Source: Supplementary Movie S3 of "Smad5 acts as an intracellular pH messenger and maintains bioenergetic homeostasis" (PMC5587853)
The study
The authors use cultured human cells to ask whether the protein Smad5, known from BMP signalling, responds to changes in the cells' surroundings. They vary temperature, extracellular pH and osmolarity, and follow where in the cell the protein is found.

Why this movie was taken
It is the live recording for raised osmolarity, one of a set of five movies covering different conditions. HEK293 cells carrying a GFP-Smad5 transgene were cultured at 37 °C, then placed in hypertonic conditions and filmed. Green is GFP fused to Smad5, so brightness reports where the protein is and how much of it there is; there is no separate nuclear or membrane marker. Single panel, a field of many cells. The exact osmolarity used for the movie is not stated. The printed clock runs from 00:00 to 04:24, most likely minutes:seconds (units are not labelled), over 25 frames, so about 11 s apart. No scale bar is given.

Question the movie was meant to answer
Does the distribution of GFP-Smad5 within cells change under hypertonic conditions, and if so how and how soon?

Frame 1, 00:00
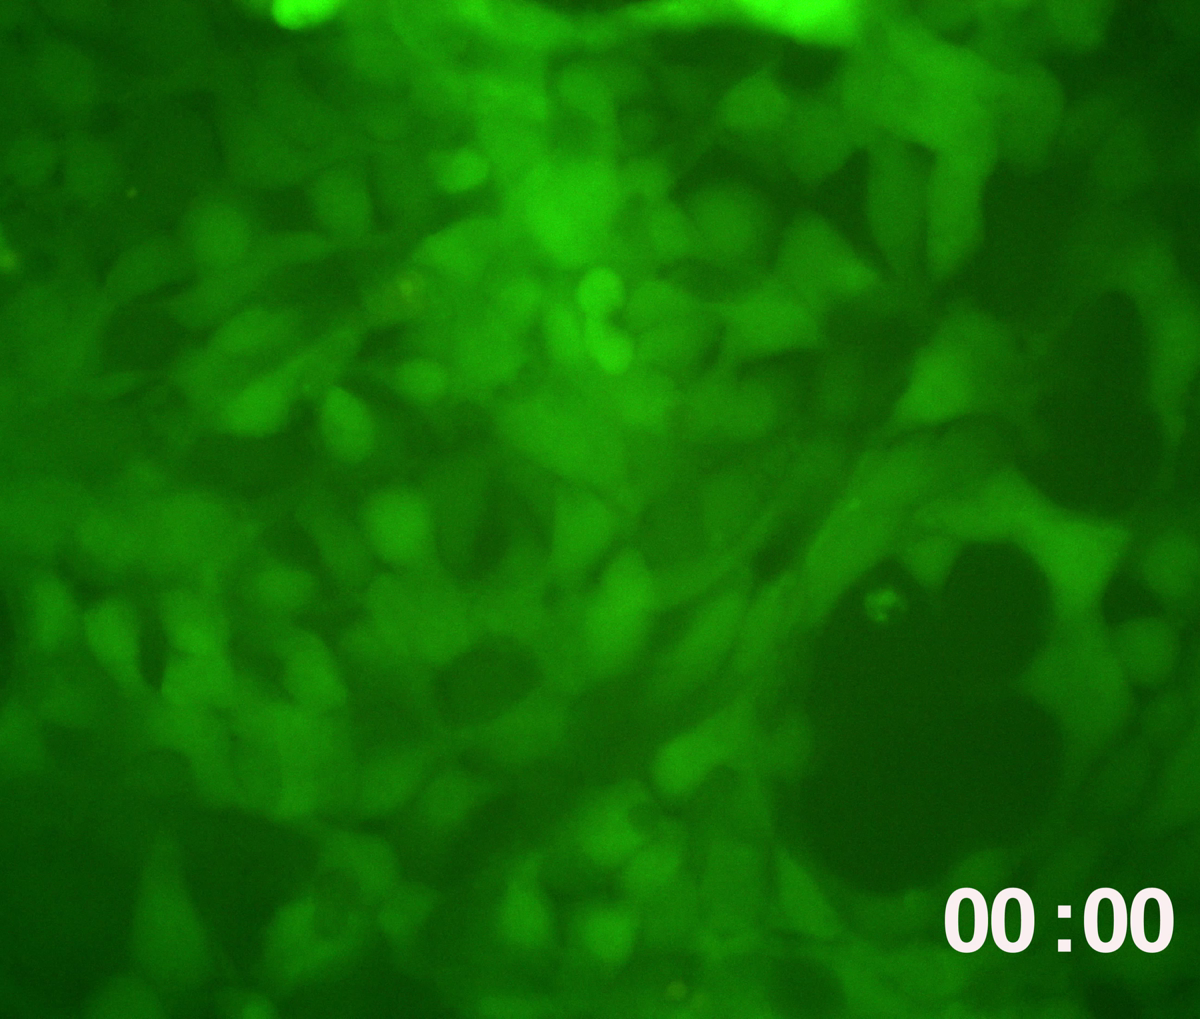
These HEK293 cells carry GFP-tagged Smad5, a protein that in other work shuttles continually between cytoplasm and nucleus. In the known BMP pathway, activated receptors phosphorylate Smad5 at its C-terminus, and it then pairs with Smad4 and accumulates in the nucleus to regulate genes. The experiment asks whether a physical stress, raised osmolarity, can shift that balance too. Hypertonic medium draws water out of cells within seconds to minutes, which concentrates ions and proteins and can disturb intracellular pH. Any of these might alter Smad5's import, export or retention, but shrinkage alone would also concentrate GFP, so nuclear signal relative to cytoplasm will matter more than brightness.

At the start, GFP-Smad5 fills most cells diffusely, out into their tapered ends, with no sharp nuclear boundary, so the protein is probably shared between both compartments. A few cells contain a brighter rounded area, which could be a Smad5-rich nucleus or simply a thicker cell body; without a nuclear marker, and with blur from overlapping cells, I can't separate these. The cells are spread and crowded around a few cell-free gaps, and they differ in brightness, probably through unequal transgene expression and thickness. Whether the hypertonic medium has already reached them is not stated, but no obvious shrinkage is visible.

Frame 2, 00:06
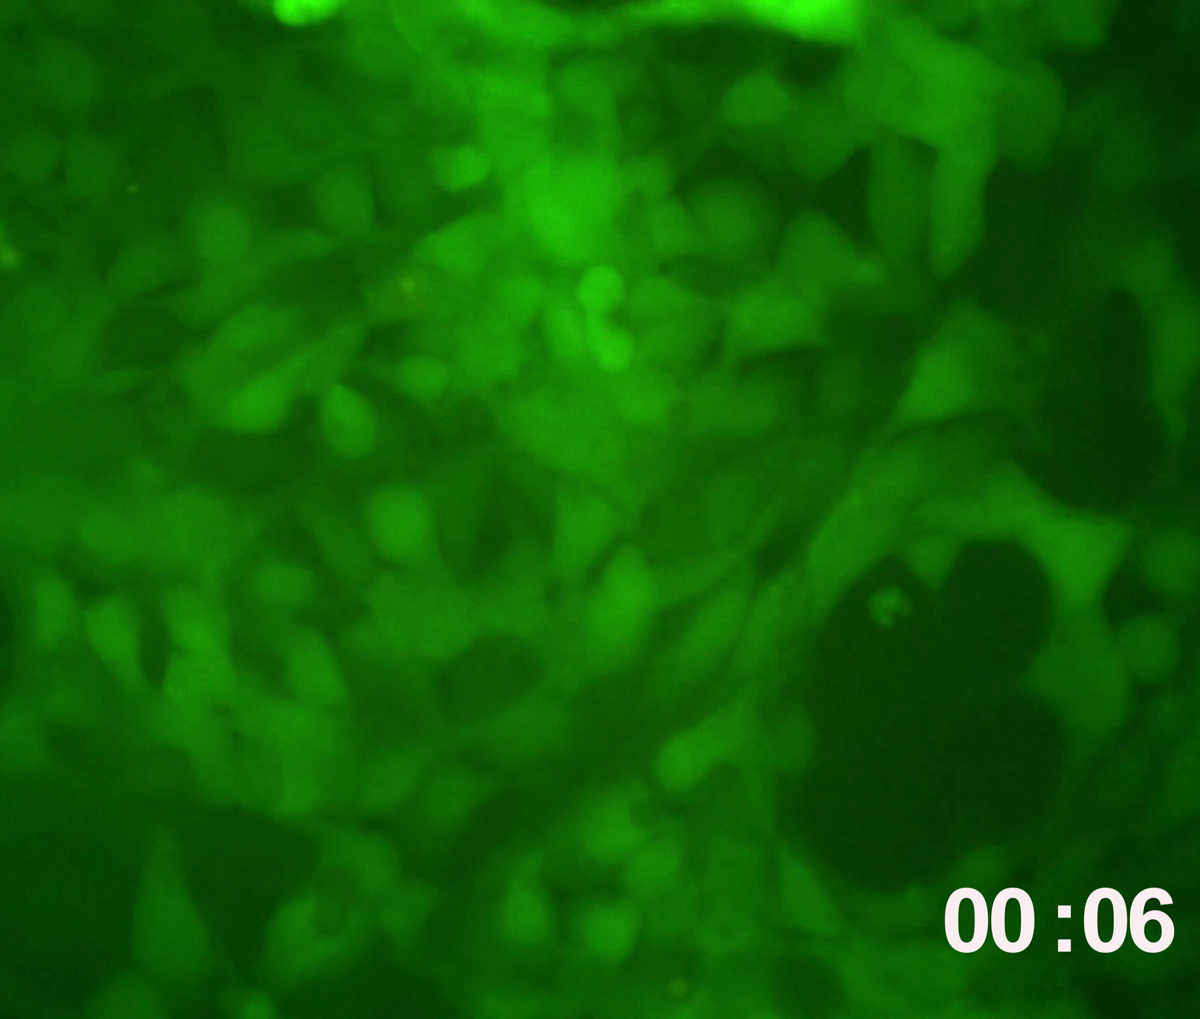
GFP-Smad5 has not visibly moved in this first step. It still fills the cell bodies and their tapered ends, and the brighter rounded areas keep the same shape and nearly the same contrast with the surrounding cytoplasm. The cells also keep their outlines and the gaps between them have not widened, so there is no sign yet of water loss. The dimming also affects the cell-free gaps, so it is not evidence of Smad5 loss.

This stillness fits the biology of transport. GFP-Smad5 is about 80 kDa, too large to diffuse freely through nuclear pores, so it depends mostly on carriers. A single crossing takes milliseconds in other work, but shifting the whole pool usually takes minutes, and the real time between frames is not stated. Either the stress has not yet reached the cells, or water loss and any change in import or export are still too small to see. The frame therefore serves as a second baseline.

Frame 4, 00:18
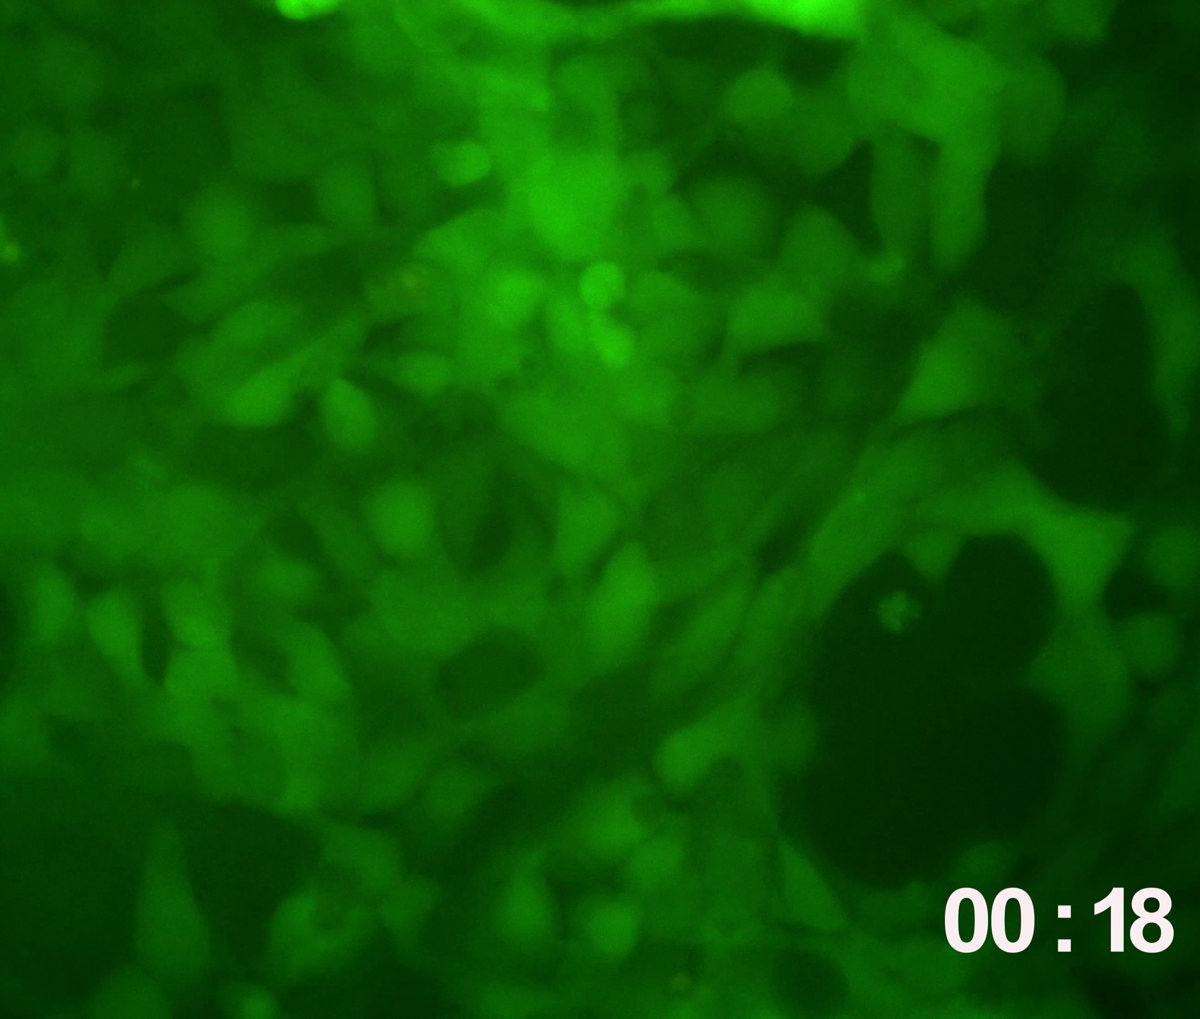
The cells still hold GFP-Smad5 diffusely through their bodies and tapered ends, with no consistent shift between nucleus and cytoplasm at 00:18. In the crowded centre, one rounded body stands out more from its neighbours, and the bright paired bodies beside it have changed contour slightly. These could be the first local signs of cells rounding or Smad5 concentrating, but a small focus change among overlapping cells would look the same, and most cells do not share them.

The cells around the large gap keep their broad attachments and its scalloped border, so they have not retracted measurably. That does not exclude early water loss: adherent cells can thin in height before their anchored edges move, and a widefield view like this would barely show it. The gaps are darker, which sharpens the contrast of the cells but reflects lower background rather than Smad5 gain. Any response is therefore still too small or too patchy to call.

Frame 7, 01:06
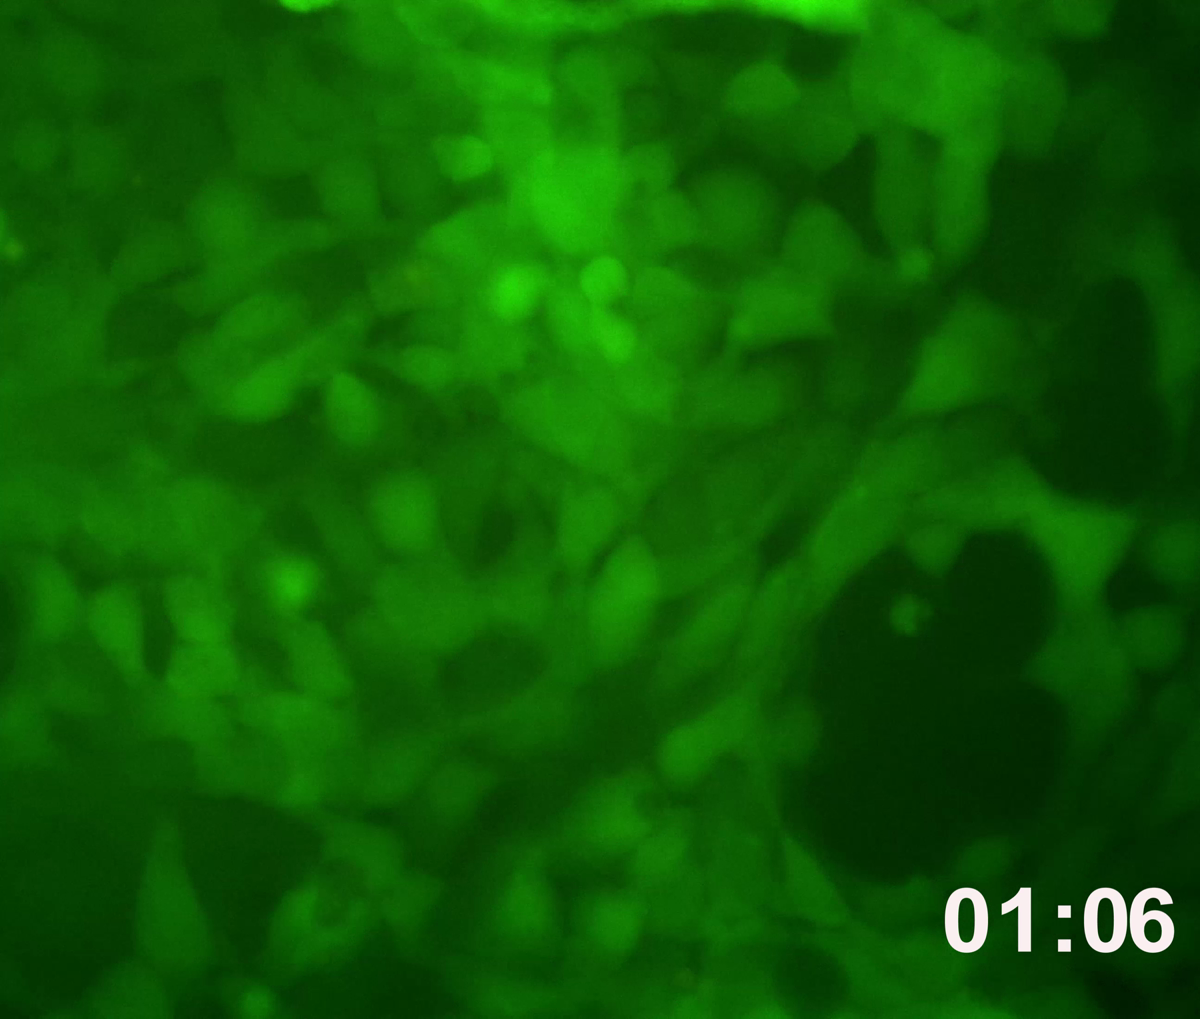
Most cells still share GFP-Smad5 diffusely across cell body and tapered ends, so the population shows no nuclear shift yet. The cells around the large gap keep its scalloped rim, giving no sign of retraction.

The exceptions are local. A bright, soft-edged rounded body has appeared abruptly among the spread cells, where only a dim one was visible, and has since faded a little. Bulk nuclear import should build up progressively, so this is more likely a loose, rounded cell passing above the layer, though a cell rounding up or concentrating Smad5 remains possible. The small body beside the tapered cells near the upper gap has shifted too, which shows that some material is poorly attached. One rounded body in the crowded centre has brightened, but its compartment is unclear.

The clock advances by 6 and then jumps from 00:24 to 01:00, so it is playback timecode at 30 counts per second. It gives the order of events, not their rates in real seconds.

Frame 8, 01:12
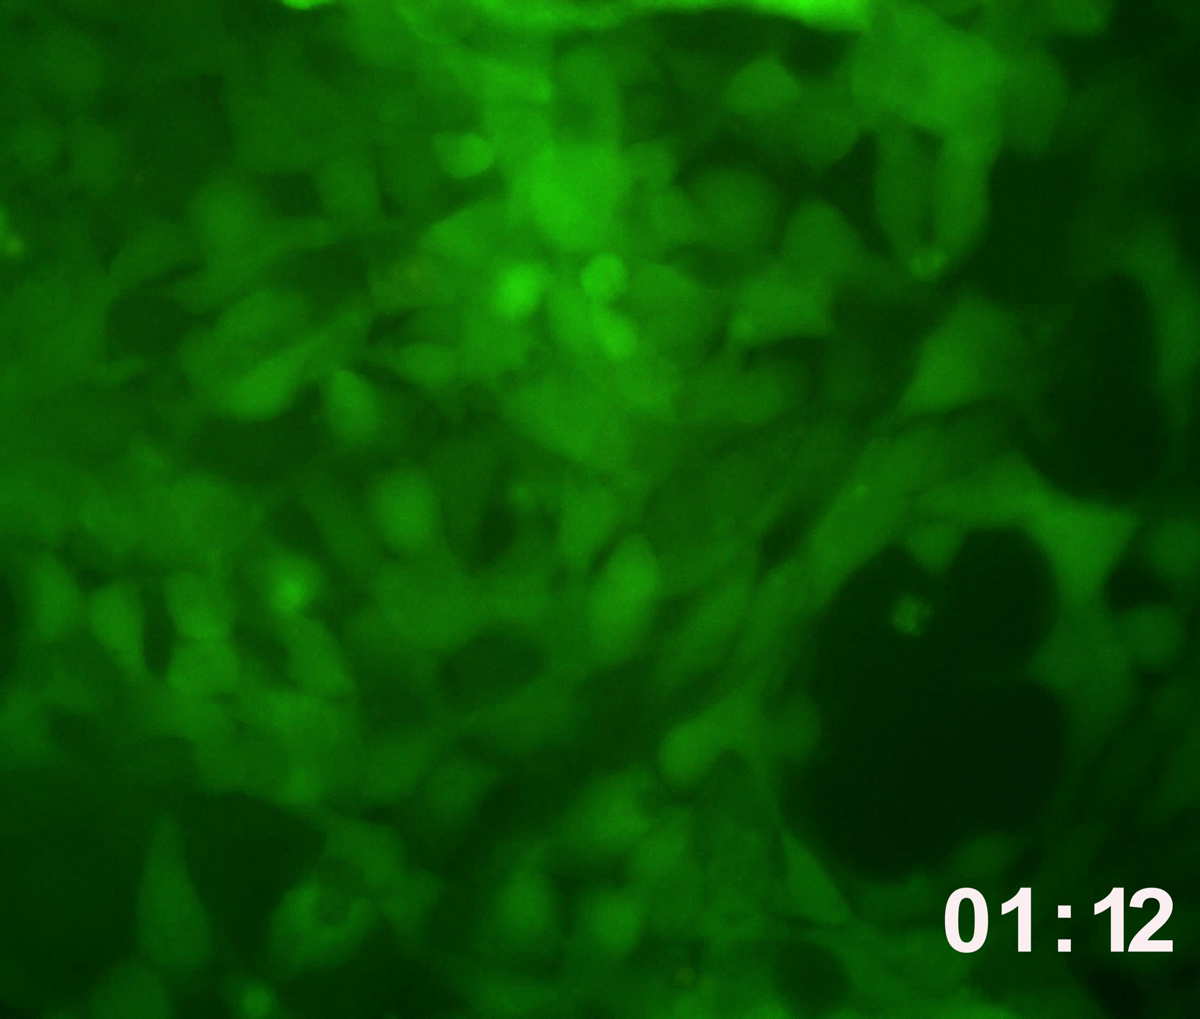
GFP-Smad5 still spreads through the cell bodies and tapered ends of most cells, and no population-wide nuclear accumulation or clearance appears over this interval. The cells bordering the large gap keep their lobed margin and connections to one another, so there is still no measurable retraction. Their edges look slightly crisper, but a small focus change would explain that, so I would not read it as cell shrinkage.

The bright rounded body among the spread cells is fading and edging toward the elongated cell beside it. It keeps moving while its neighbours stay put, which supports a loose, rounded cell drifting above the layer rather than an attached cell concentrating Smad5. A second small body has come into view over the narrow space between the central spread cells, and the one at the tip of the paired tapered cells moved again. Such pieces are probably poorly attached cells or fragments and do not report on transport in intact cells. Any osmotic effect on Smad5 import, export or retention remains below what this view can resolve.

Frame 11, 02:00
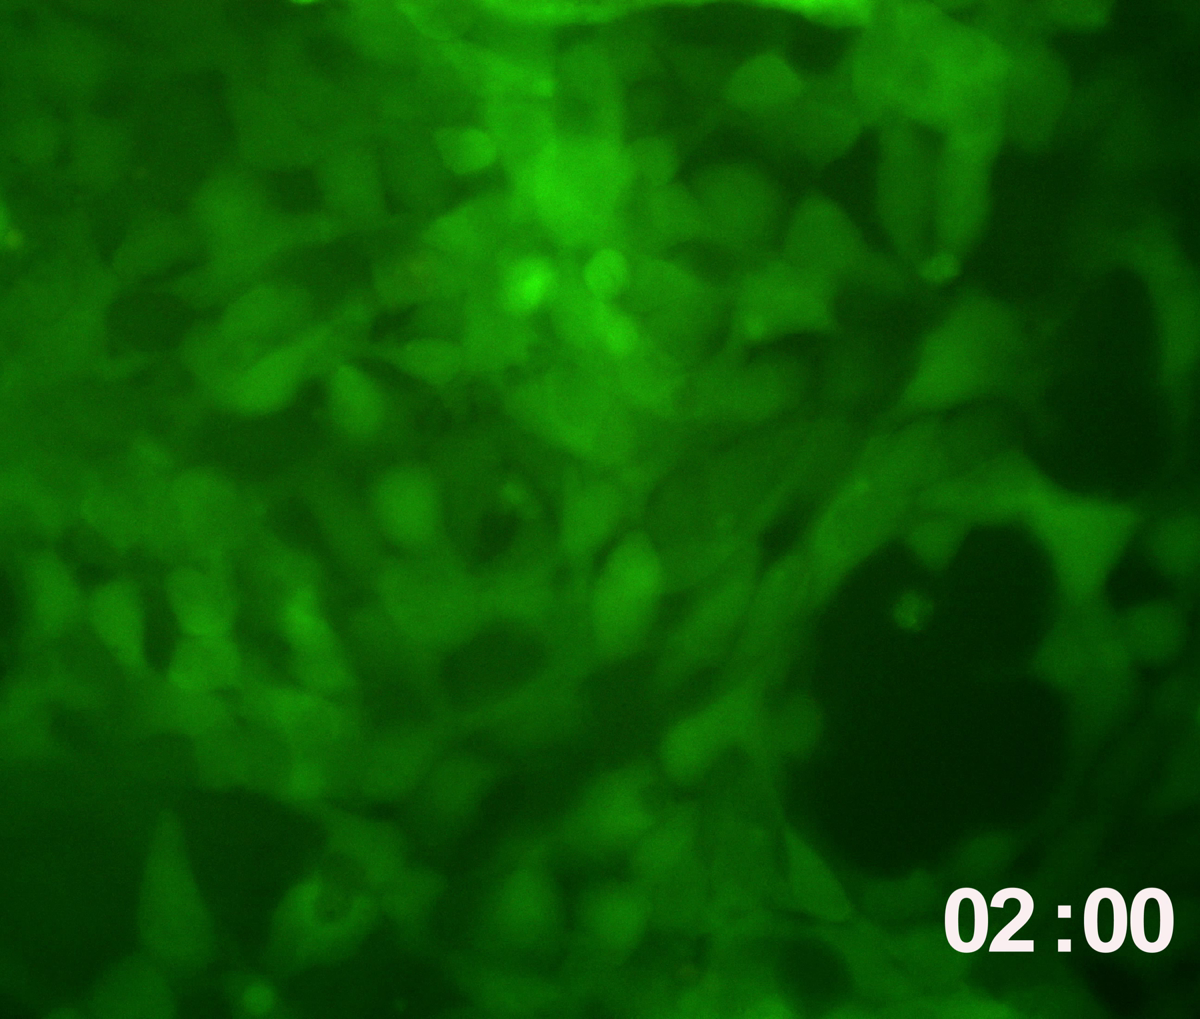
GFP-Smad5 still fills most cells, but a few are starting to hold less of it in a rounded, probably nuclear, interior. In the cluster above the paired tapered cells one cell now has a small pale centre, and in a cell of the spread sheet the interior slips from level with its surroundings to about 0.94 of them. This could be the first sign of Smad5 leaving the nucleus, through faster export, weaker import or weaker retention. It is faint and the compartment is unmarked, so I hold it loosely. The overall brightening also lifts the cell-free gaps, so it does not show that shrinkage has concentrated Smad5.

The cells lining the large gap hold its lobed rim, so any water loss has not pulled their anchored edges inward, though loss of height remains possible.

The bright rounded body among the spread cells moves onto the elongated cell beside it and narrows to a streak there, probably a loose cell settling against it. The small body between the central cells moves into the space between them, and the one at the paired cells' tip shifts again.

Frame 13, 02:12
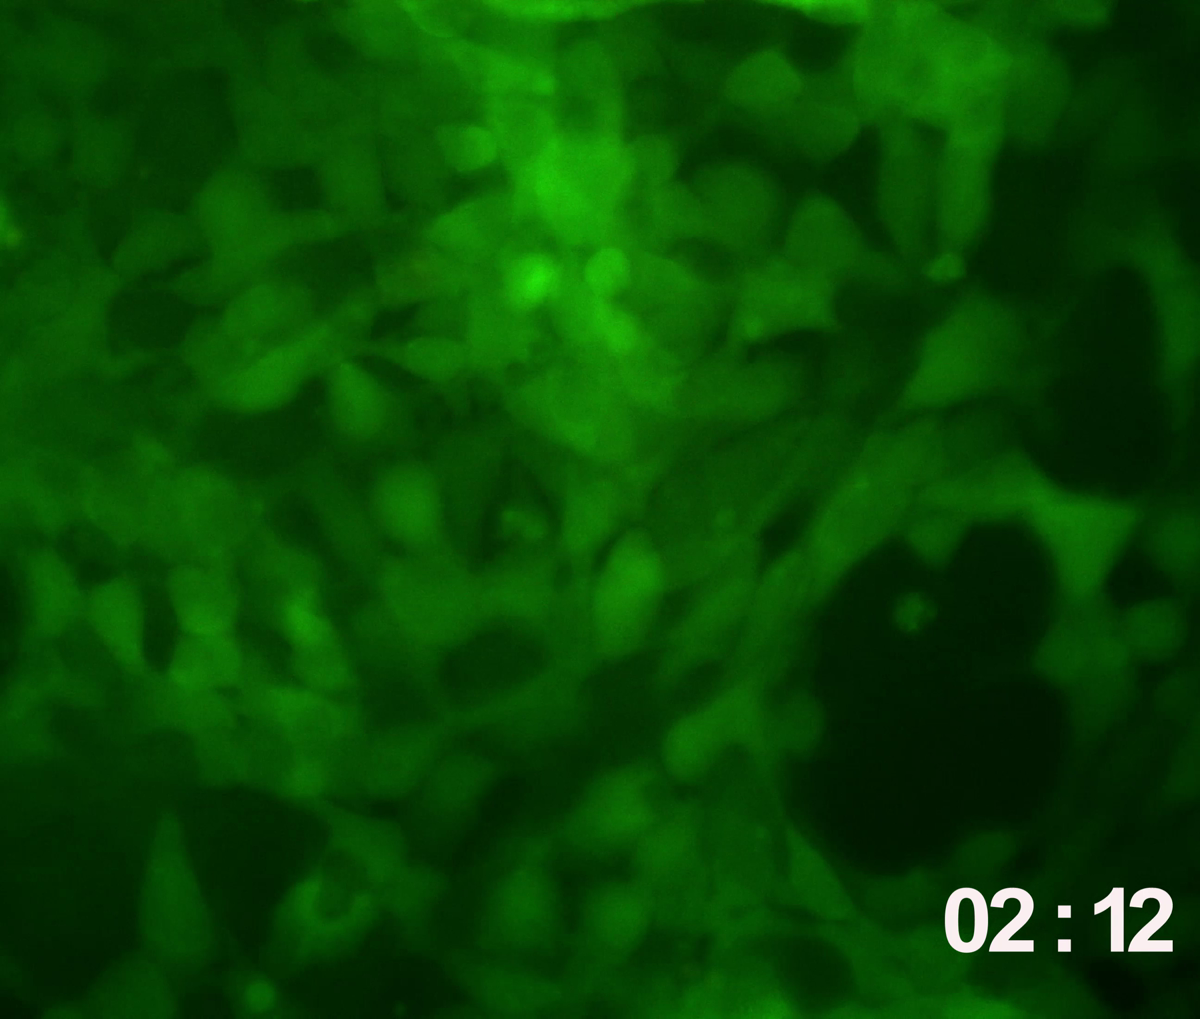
A subset of cells now shows GFP-Smad5 more clearly depleted in rounded, probably nuclear, interiors. One cell of the spread sheet has become a bright ring around a pale centre, its interior falling from about 0.94 to 0.91 of its surroundings, and the pale centre in the cluster above the paired tapered cells deepens from 0.88 to 0.85. Net exit from the nucleus would produce this. Less out-of-focus haze at 02:12, when cells and gaps dim together, probably adds to the contrast. Most other cells still look filled, so the population has not shifted as a whole. Cells around the large gap hold its lobed rim and their connections, so shrinkage has not visibly pulled in their anchored edges.

The small body in the narrow space between the central spread cells shifts and changes shape into a hook. It is probably debris or a loosely attached cell fragment, although a living cell blebbing under water loss could look similar. The body at the paired cells' tip moves again, while the small one within the large gap stays put. Such isolated motion is not evidence of a coordinated osmotic response.

